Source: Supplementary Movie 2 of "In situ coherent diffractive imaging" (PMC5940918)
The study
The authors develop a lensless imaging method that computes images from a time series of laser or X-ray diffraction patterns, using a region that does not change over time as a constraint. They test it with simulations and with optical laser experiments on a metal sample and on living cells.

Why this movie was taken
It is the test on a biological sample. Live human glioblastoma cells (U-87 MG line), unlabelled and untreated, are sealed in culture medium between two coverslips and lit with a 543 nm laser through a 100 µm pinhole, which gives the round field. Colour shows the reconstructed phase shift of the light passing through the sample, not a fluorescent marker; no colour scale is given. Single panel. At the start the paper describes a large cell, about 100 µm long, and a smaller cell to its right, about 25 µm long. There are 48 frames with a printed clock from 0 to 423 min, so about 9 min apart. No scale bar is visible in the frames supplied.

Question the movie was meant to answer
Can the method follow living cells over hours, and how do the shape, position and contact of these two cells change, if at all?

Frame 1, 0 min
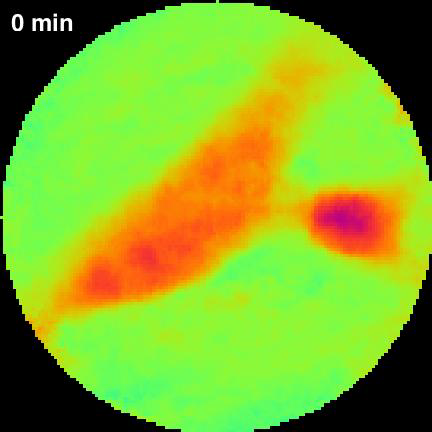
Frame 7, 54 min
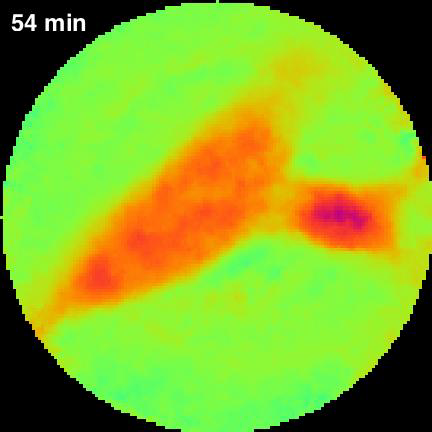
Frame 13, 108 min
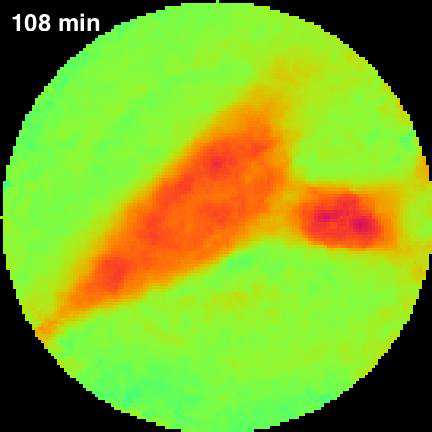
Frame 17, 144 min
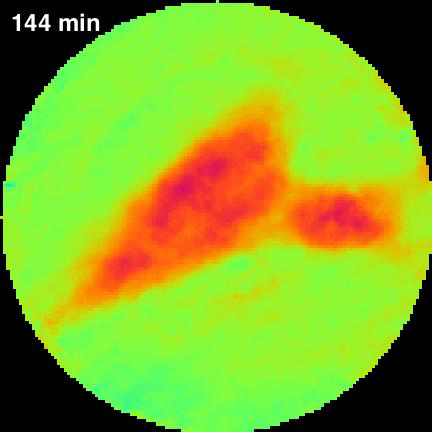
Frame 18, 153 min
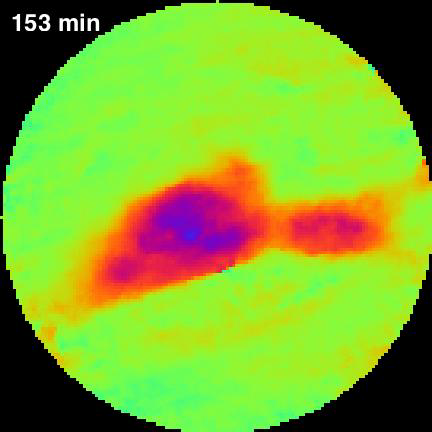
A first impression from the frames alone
The two cells may trade dry mass in opposite directions through their junction. Seen: the smaller cell starts with a strong central ridge of phase shift that fades by about 108 to 126 min without a matching growth in outline. The cell then becomes narrower and stays only moderate until about 324 min. Over the same period the bridge thickens and the large cell's mid-body gains phase. From 342 to 423 min the neck and smaller cell gain phase again as the large cell closes in. Known: phase summed over a cell's area tracks dry mass, so flattening alone should conserve it. Inference: material could move through an open channel or merged region, first toward the large cell and later back. This would be more informative about the authors' claim of fusion than the shape change is. Flattening, a shifting boundary between the cells, overlap, phase-wrapping errors and a nonlinear colour map are all serious alternatives.

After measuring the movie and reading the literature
Smaller cell flattens; no mass trade shown
In one movie of one pair of tumour cells, the smaller cell's bright ridge fades while its summed signal changes little, and its later gain is no more than simple overlap with the large cell would give, so two-way passage of material is not shown, though a small one-way loss cannot be ruled out.

First, what could not be tested: there is one cell pair, no marker in the cytoplasm and no raw phase. Exchange itself is untested. What can be tested is whether phase leaves one cell as it enters the other.

When a cell flattens, its centre becomes optically thinner although nothing is lost. Fig. 4 prints the colour scale the movie lacks, so each frame could be turned back into phase and levelled on cell-free background.

The visible part is right. The small cell's peak falls from about 1.05-1.1 to 0.9 π by 108-126 min, and the bridge thickens. Its sum hardly follows: 267±4 in the first hour, 263±6 in the second, against a background error of 8-9; the large cell goes from 894 to 902. Moving 10% of the phase in the pixels would have given 233, and 5% gives 247. The ridge above 0.8 π that vanishes is about 3% of the cell. This resembles the flattening described in spreading fibroblasts.

The sum is not perfectly flat. All five tracked lines slope downward (central one -4.8±2.1 units/h), and about 7% could have left in two hours. Fixed lines between the cells fall by only 1-3±2. Lines deeper in the small cell fall faster and the neck zone fills, which suggests spreading into the bridge; whose cytoplasm fills it is unknown.

The late "return" is unnecessary. Sliding the two earlier cells together as rigid pieces predicts at least the observed right-hand phase in 57 of 60 (non-independent) comparisons from five starting frames. That shows overlap is sufficient, not that it is the mechanism.

The middle period is the weakest part of my reading. From 135-144 to 288-315 min the small cell's sum falls from 247 to 213. Steps are opposite in 23 of 37 frame pairs and 10 of 15 large ones, which either exchange or a shared moving boundary would give. Against exchange, the large cell gains about twice the loss, the total steps up, and both cells rise together at 324 min. Away from the neck the correlation is -0.18. Streaks and cut-off edges appear from 153 min. One-way loss stays possible.

The paper reports attachment and fusion but, in what I read, no per-cell sums. Ptychography confirms shapes, not brightness. U87 cells pass mitochondria through nanotubes, so exchange is plausible; balanced mixing would leave no net signal, so these sums do not disprove fusion.

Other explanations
1. Early transfer, small to large (0-126 min), about 5%. For: 5 of 5 tracked lines fall, large-cell slope is positive (+6.1±3.6). Against: fixed lines between the cells (285-305 px) are within 2 SE of zero, and window means change by less than the background SD. A transfer up to about 7% is not excluded.
2. One-way transfer, small to large, about 135-315 min, about 12%. For: the drop from 0-63 to 288-315 min is 20-26% for lines at -20, 0, +20 px, and persists with other thresholds and none. Against: the large cell gains about twice what the small loses; the sum rebounds 216 to 244 in one frame at 324 min with the large cell also rising; changes 20 px back from the neck correlate at only -0.18.
3. Return flow after 342 min, about 2%. Against: overlap predicts as much or more in 57 of 60 comparisons. Not excluded as balanced mixing.
4. Colour-map nonlinearity, under 5%: map near linear.
5. Phase-scale, unwrapping or reconstruction error: a real contributor. Streaks and cut-off lower edges from 153 min; total steps up about 4% at 153 and again by 324 min. By eye ptychography gives about 2 π in the large cell at 153 min, against 1.44 π here.
6. Dry-mass growth, loss or death in either cell: not excluded for the middle decline.
The percentages are judgements, rivals 1 and 2 overlap.

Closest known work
Nearest: PMC7463699 (opened), quantitative phase imaging of spreading fibroblasts: early spreading shows high dry-mass density, followed by flattening. Same: the centre fades as a cell flattens. Differs: single freshly spreading Rat2 cells, no partner. What is left as new is only the measurement on this pair, not a new phenomenon.
PMC8303735 (opened): HeLa dry mass changes by a mean maximum of 3.7% over 10 min while size changes 12.3%. Same: mass steadier than shape. Differs: optics, no contact.
PMC10598779 (opened): live U87 cells move mitochondria through tunnelling nanotubes. Same cell line and passage of material; differs in thin nanotubes and labelled organelles.
PMC7509401, PMC12587739 (not opened): U87 nanotube networks.
PMC5940918: the source paper. No report of label-free dry-mass exchange between fusing cells appeared in my searches, which match title and abstract words only.

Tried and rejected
Column-profile minimum as the neck: unreliable after about 297 min. Tracked least-phase cut: slides off the small cell after about 333 min, so later values were not used. First overlap model used only the 324 min frame, which sits just after an upward jump and could bias the prediction up; repeated with five base frames. Lower bases shrink the excess but do not reverse it. Earlier 10% test was arithmetic; replaced by a pixel injection. Unmasked whole-field sum drifts from 1189 to 1381, so was not used as a conservation test. Ptychography compared by eye only. Picograms computed but not relied on.

